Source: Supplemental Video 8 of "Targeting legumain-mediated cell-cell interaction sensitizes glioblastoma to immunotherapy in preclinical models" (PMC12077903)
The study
The authors ask what legumain (LGMN), a protease found in tumour-associated macrophages, does in macrophages and in glioblastoma cells, using cultured cells, inhibitors, gene knockdown and mouse tumour models.

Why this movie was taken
It belongs to a pair (Videos 7 and 8) comparing macrophages with and without the LGMN inhibitor RR-11a (20 nmol/L). By the order of the text, the cells are primary bone marrow-derived macrophages from C57BL/6 mice. Video 8 is probably the RR-11a-treated well and Video 7 the control, but no label confirms this. Cells were in a 96-well plate in an Incucyte live imager, one image every 15 min for 24 h (97 frames fit this). Single panel: grey image of the cells with coloured circles and lines overlaid, presumably from the tracking program TrackMate. The colours run from blue at left to red at right; their meaning is not stated, and they are not described as a fluorescent marker. No clock or scale bar is visible.

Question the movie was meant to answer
How do these macrophages move over a day in culture, and does blocking LGMN make any difference to their speed?

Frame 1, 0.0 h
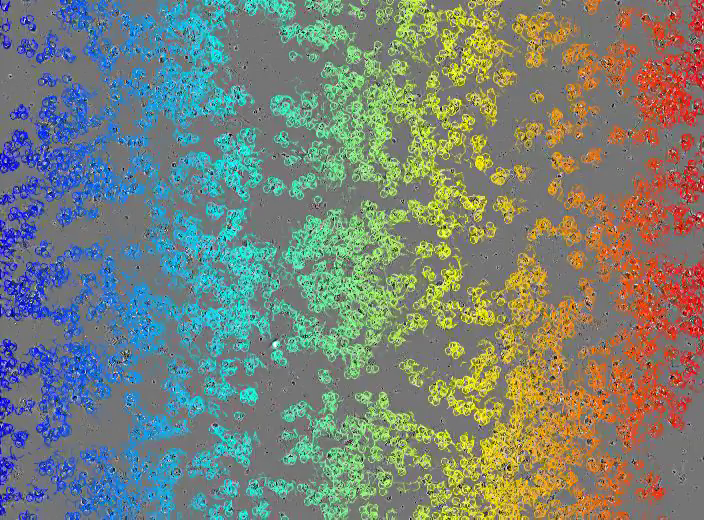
The system is a culture of primary mouse macrophages, probably grown from bone marrow and probably treated with RR-11a, settled on the floor of a plastic well. Macrophages of this kind normally crawl by pushing out actin-rich ruffles and lamellipodia, gripping through short-lived integrin adhesions and pulling up the rear with myosin. Without an attractant gradient, they usually wander and probe rather than migrate together. Legumain is an asparagine-cutting protease that works mainly in lysosomes and can also be secreted. Blocking it could alter motility through matrix or adhesion turnover, or through signalling, and this movie alone cannot say which.

At the start, the macrophages are already unevenly spread, crowded into patches with bare substrate between them and a few small groups or single cells in the open. The population therefore has both free space to enter and neighbours to collide with. Lines already accompany the tracked cells at time zero, so they must show movement still to come; probably each is a limited stretch of path around the present moment. Many are short and tangled close to the cells, which hints at local wandering. The overlay's colour follows position across the well, so it does not report speed or legumain activity. Any inhibitor effect needs comparison with the control.

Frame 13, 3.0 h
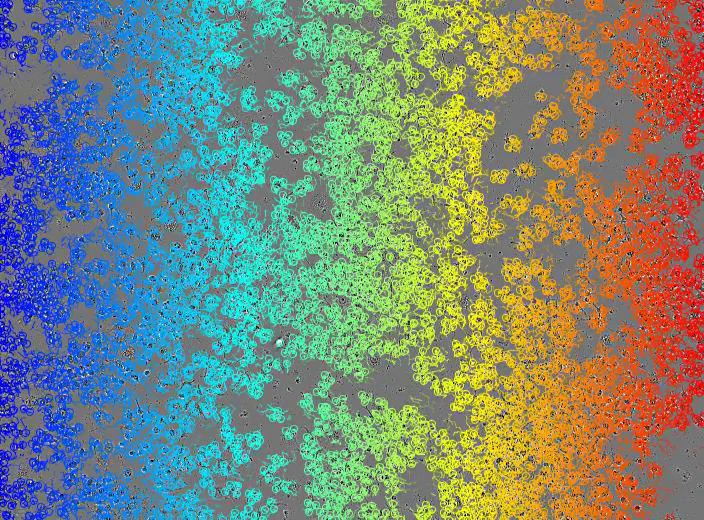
The macrophages mostly wander close to where they began, and the tracked features around them multiply, so the culture seems to fill in without migrating as a sheet. Untracked ground falls from about half of the field to a little over a quarter in three hours, narrowing many gaps and joining patches. Yet several larger bare areas and the small isolated groups persist near their original places; groups that can be followed shift only about a quarter of their own width in two hours. That argues against a shared direction and for short, independent excursions.

What adds the new features is less certain. Cell division is an unlikely main cause in three hours. The isolated groups do not clearly widen, so strong flattening is not evident either; late-settling cells, ruffles or vesicles becoming detectable, and cells moving in from crowded patches are all possible. Part of the gain is probably in the display, because no past path exists to be drawn at the start. Overlapping circles may mark several features of one macrophage, and a few speckled, cell-like bodies in the gaps have no circles. The denser tracking does not show faster movement or an effect of RR-11a.

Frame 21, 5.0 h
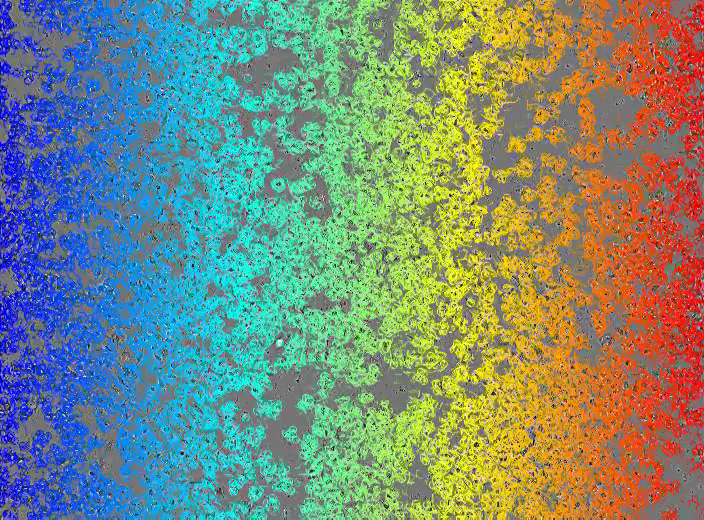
The macrophages probably continue to probe around the places where they have settled, each making short excursions rather than leaving for open ground. Detections thicken gradually over these two hours, and untracked ground falls from a little over a quarter of the field to under a fifth. The loss is spread over the whole culture, with gaps shrinking from their margins inward. The larger clearings and the isolated groups beside them stay in recognisable places, so there is still no sign of a shared direction.

Several isolated groups look like rosettes of circles around one small centre. A macrophage could offer several detectable features, such as ruffles and vesicles, although tight cell clusters or a slight focus change could look similar. The rosettes keep much the same size, so the filling comes more from additional tracked features than from each group spreading. A speckled body in the central clearing, uncircled at 3 h, carries a small ring of circles by 5 h while staying where it was. An empty overlay therefore does not prove bare plastic, and new circles do not prove a new arrival. Gap closure cannot be read as migration speed, and any effect of blocking legumain remains untested here.

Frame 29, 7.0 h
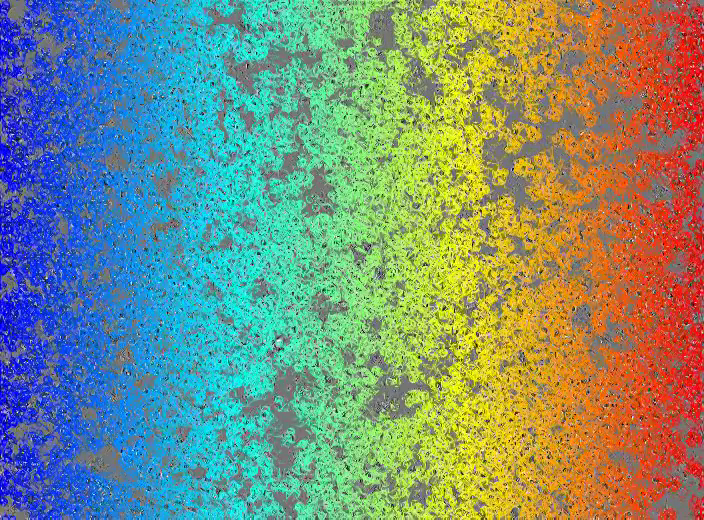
The macrophages probably keep reaching short distances into the space beside them, so isolated groups link with neighbours without any bulk migration. Untracked ground roughly halves, to about a tenth of the field. The ring-like groups beside the upper-middle gaps merge into the surrounding patch, the lower clearing breaks into smaller pieces, and the broad gap toward the upper right becomes a narrower, branched one. The gaps shrink from several sides, which fits actin-driven protrusion and local wandering better than a shared cue.

The remaining gaps stay where they were, and a few contain speckled bodies that are probably macrophages the software detects only partly. The body in the central clearing has hardly moved since 5 h, still with an open margin round it. Complete paths would have filled these gaps from the start, so the lines probably cover a limited time window. That window is already full by now, so the continued filling reflects more tracked features: cells moving in, better detection, or both. Neither speed nor an effect of blocking legumain can be judged from it.

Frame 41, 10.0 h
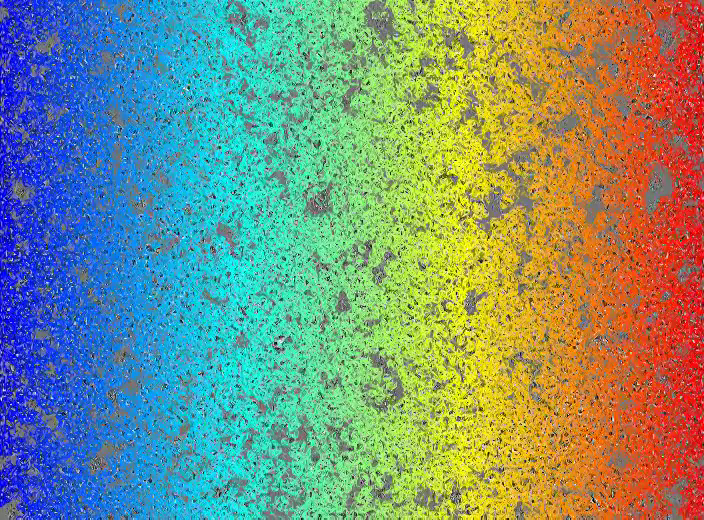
The macrophages now appear to be rearranging locally rather than only filling space. Larger clearings keep breaking up: the branched gap toward the upper right shrinks to scattered pieces, and the lower clearing becomes small islands. Meanwhile a new opening appears between the right-hand patches at about 8.5 h and persists, and a gap nearer that edge widens and rounds out by 10 h. Earlier notes treated filling as one-way and the gaps as fixed; that no longer holds.

Such exchange fits independent crawling, with actin protrusion carrying cells into some spaces while myosin-driven rear retraction, or loosening contacts, exposes others. No shared direction emerges. Reopening also supports track lines that expire, since permanent history could only accumulate. However, some gaps still contain speckled bodies, so very flat or blurred macrophages may simply have dropped out of detection. Whether blocking legumain alters this turnover remains unknown without the control.

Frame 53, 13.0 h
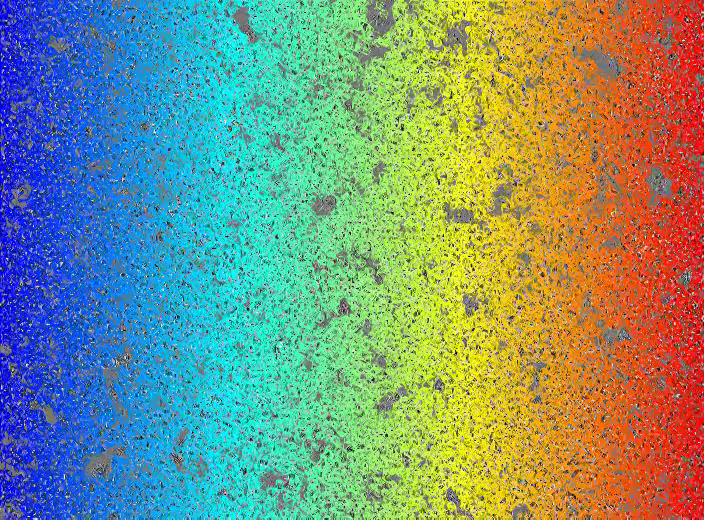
The macrophages are probably still trading places locally, and on balance they fill more space than they vacate. Coverage thickens over most of the well, and the curved clearing below centre shrinks to a short remnant. Toward the right, a branched gap loses its upper arm while a new arm opens on its other side from about 11.5 h, then splits off by 13 h. A pocket beside it opens near 11 h and has mostly closed again, and another opens toward the upper right by about 12 h. Opening and closing within one to three hours fits cells extending and retracting independently, without a shared cue.

The right-edge gap that had widened by 10 h is now smaller, so that widening was temporary. Other gaps, at the centre and the top, hardly move, and the central one encloses speckled material, perhaps a stationary macrophage, clump or debris that goes undetected. Track expiry could mimic some of this turnover, and an RR-11a effect remains untested.

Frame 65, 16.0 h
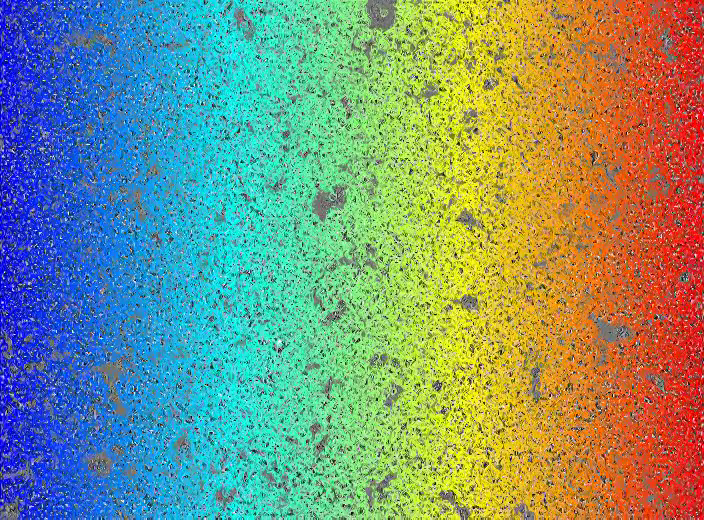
The macrophages probably continue to exchange space locally, and on balance they leave the right half of the culture more evenly covered. The branched gap right of centre loses most of its upper arm by about 14.5 h and dwindles to a small remnant, while the opening toward the upper right breaks up over a similar period. Such staggered closures fit separate cells protruding or crawling in, rather than one population-wide response.

The right-edge gap closes differently. It holds a single speckled body that stays put; a circle appears on that body at about 13.8 h, the gap shrinks from about 14.2 h, and it is nearly gone by 16 h. This is probably a flat macrophage coming into detection, with neighbours perhaps closing on it, so not every closure is a cell crawling in.

Elsewhere, cells seem to withdraw or thin out. The central gap gains a side lobe from about 14 h, a lower-right gap roughly doubles by 15.5 h beside another speckled body, and a thin clearing already present toward the lower left widens about threefold. The central gap therefore is not as fixed as I suggested at 13 h. Lost detections could enlarge gaps too, so this turnover measures neither cell speed nor legumain's contribution.

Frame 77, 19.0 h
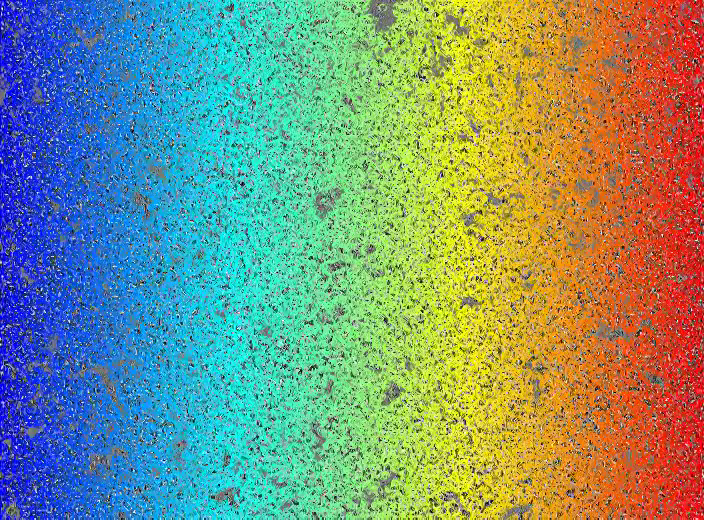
The macrophages are probably still swapping space locally, and several clearings that grew before 16 h are now being refilled, so those enlargements were temporary. The central gap stays elongated until about 18 h, then shrinks and becomes speckled with detections. The larger lower-right gap narrows earlier, from about 16.5 h, to a ragged streak. This uneven timing fits separate cells protruding or crawling in from the margins.

Other places open or persist. A gap appears beside the long-lived top clearing from about 18 h, and small pale patches open toward the upper right by 19 h. In the lower left, the elongated clearing thins to a slanting strip rather than closing. Near it, a spindle-shaped opening around speckled material grows until about 18 h and mostly disappears by 19 h. That could be a macrophage slipping out of and back into detection, so not every opening means a cell has left. There is still no shared direction, and the effect of blocking legumain on speed remains untested.

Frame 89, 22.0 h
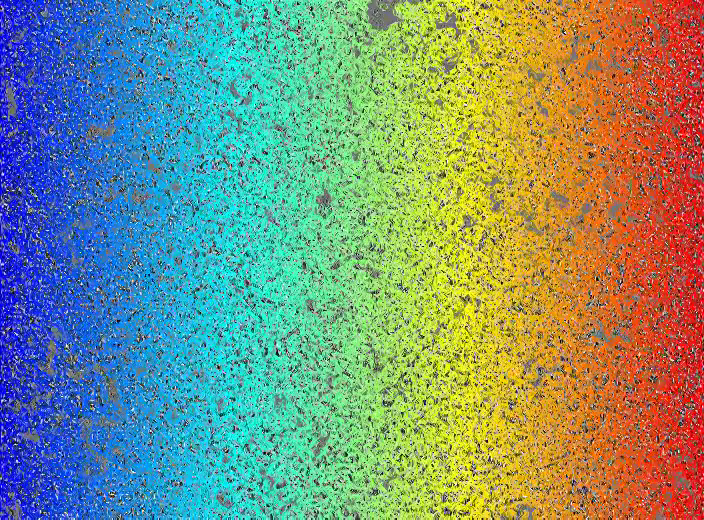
The macrophages are probably still rearranging locally, but by 22 h they no longer show net filling. The long-lived top clearing spreads sideways late in the interval, the openings beside it remain, and a narrow gap at the left edge lengthens from about 20.5 h. Further small openings appear right of centre from about 20.5 h and farther right by about 21.5 h. Meanwhile the central gap shrinks to a small, dark-speckled remnant, and the one below centre largely fills by 21.5 h. Opposite changes in separate places fit independent protrusion and retraction better than a common direction or general detachment.

Many gaps fade together in the single image at 20.0 h and return in much the same places by 20.25 h, which points to a focus or detection change rather than cells briefly entering and leaving. From about 21.5 h the tracked cover also starts to thin slightly over the whole field. Fewer future positions remain to be drawn as the recording nears its end, so this is probably the display and not cells withdrawing together. Only lasting openings in particular places support local movement. Neither cell speed nor legumain's contribution can be judged from this.

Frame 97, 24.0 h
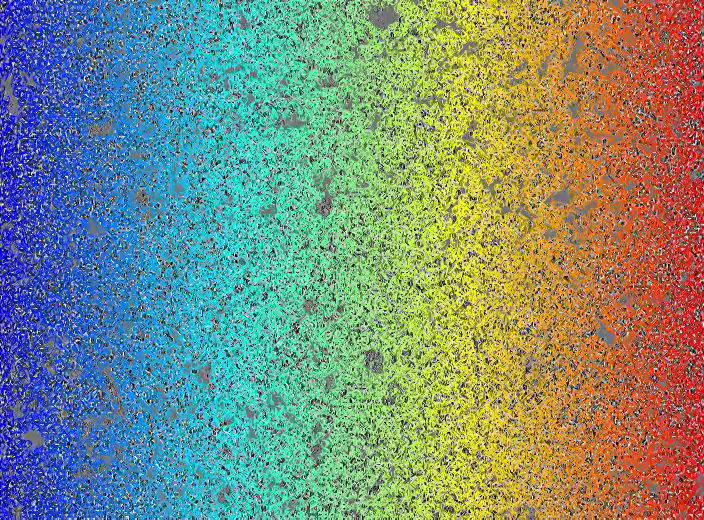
The macrophages probably end the day still rearranging locally, with no shared direction. A gap in the upper right lengthens from about 22.2 h and lasts, and the group right of centre joins into a broader opening around 23 h that partly breaks up by 24 h. In the lower left, a compact clearing grows from a small patch, while the slanting strip persists as a thin, speckled line. Such separate, local changes fit actin-driven protrusion in some cells and rear retraction in others.

The top clearing loses its sideways extension within about an hour, so that spread was brief. Below centre, a rounded, darkly speckled patch is clear by about 23 h, so the filling I described there did not last. It may hold a macrophage cluster or debris that the software misses.

The most obvious change is that the tracked cover thins everywhere, from about 89% to 79% of the field, and more of the dark and bright cell texture shows through. The paired well thins at the same time although its cells had been filling space until about 22 h. The cause is therefore probably the ending of the drawn paths with the recording, and general retraction or detachment is not shown. Whether RR-11a slows these cells still needs individual track speeds compared with the control.

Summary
Macrophages of this kind usually crawl by extending actin-rich margins, gripping through short-lived integrin adhesions and retracting the rear with myosin. Here the cells start in uneven patches with open ground between them (0 h). Untracked ground falls from about half of the field to under a fifth by 5 h and about a twentieth by 10 h, while isolated groups stay near where they began. The groups do not clearly widen, so the filling comes mainly from more tracked features: local excursions, late settling or better detection. Division is an unlikely main cause this early. From about 8.5 h some gaps open while others close, and by 13 h only scattered clearings remain. Local turnover continues to 24 h. The lasting, opposite changes in separate places fit independent protrusion and retraction, with no shared direction. Part of the change is technical: many gaps faded in one image at 20 h, and the field-wide thinning after about 21.5 h also occurs in the paired well, probably because the drawn paths run out with the recording. Legumain activity is not visible. Added legumain degraded fibronectin and collagen I in other work, and RR-11a blocked this (PMC4964568), so matrix turnover is one possible route, but the movie shows none of it.

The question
The movie answers this partly for how the cells move, and not for whether blocking LGMN changes their speed. Over the first hours (0 to 5 h) isolated groups wander locally; the few that can be followed shift about a quarter of their width in two hours. The shifting gaps from about 8.5 h to 24 h suggest uncoordinated rearrangement, and no frame shows a sheet moving or a common heading. Video 7, presumably the control, shows the same pattern: isolated groups shift a similar distance in two hours, and tracked cover climbs for most of the day. That match is weak evidence, because few groups could be followed here and slow ones are easier to follow. Video 7 also starts much sparser (about 19% tracked cover against 42%), so its later filling cannot be credited to the absence of inhibitor. By 13 h the overlay is too dense to follow single macrophages, several circles can mark one cell, and hue follows position, not velocity. Treatment is itself inferred. Per-cell track speeds from replicate wells matched for density would answer the question.

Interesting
First, isolated groups form rosettes of circles from the start and keep much the same size. A macrophage may offer several trackable ruffles or vesicles, so "speed" could partly report membrane or organelle motion. I am moderately confident. Nuclear labelling and re-tracking would test it, and would show whether RR-11a changes ruffling rather than travel.

Second, a clearing at the top edge stays in place at 13, 19 and 24 h while others turn over. It contains speckled texture, and at 13 and 19 h a circle or short line, so a flat, poorly detected cell seems more likely than a patch the cells avoid. My confidence is low to moderate. A membrane dye and staining for adsorbed matrix would separate them.

Third, some speckled bodies sit still in gaps and drift in and out of detection. One in the central gap is uncircled at 3 h and ringed by 5 h, and speckled material remains there to 24 h. Another at the right edge gains a circle at about 13.8 h before its gap closes by 16 h. They could be very flat macrophages, clusters or debris being engulfed. I am confident that they persist, but not of what they are. Higher-magnification imaging with nuclear, membrane and death dyes would identify them; if engulfment is seen, legumain-deficient cells could show whether lysosomal clearance slows.

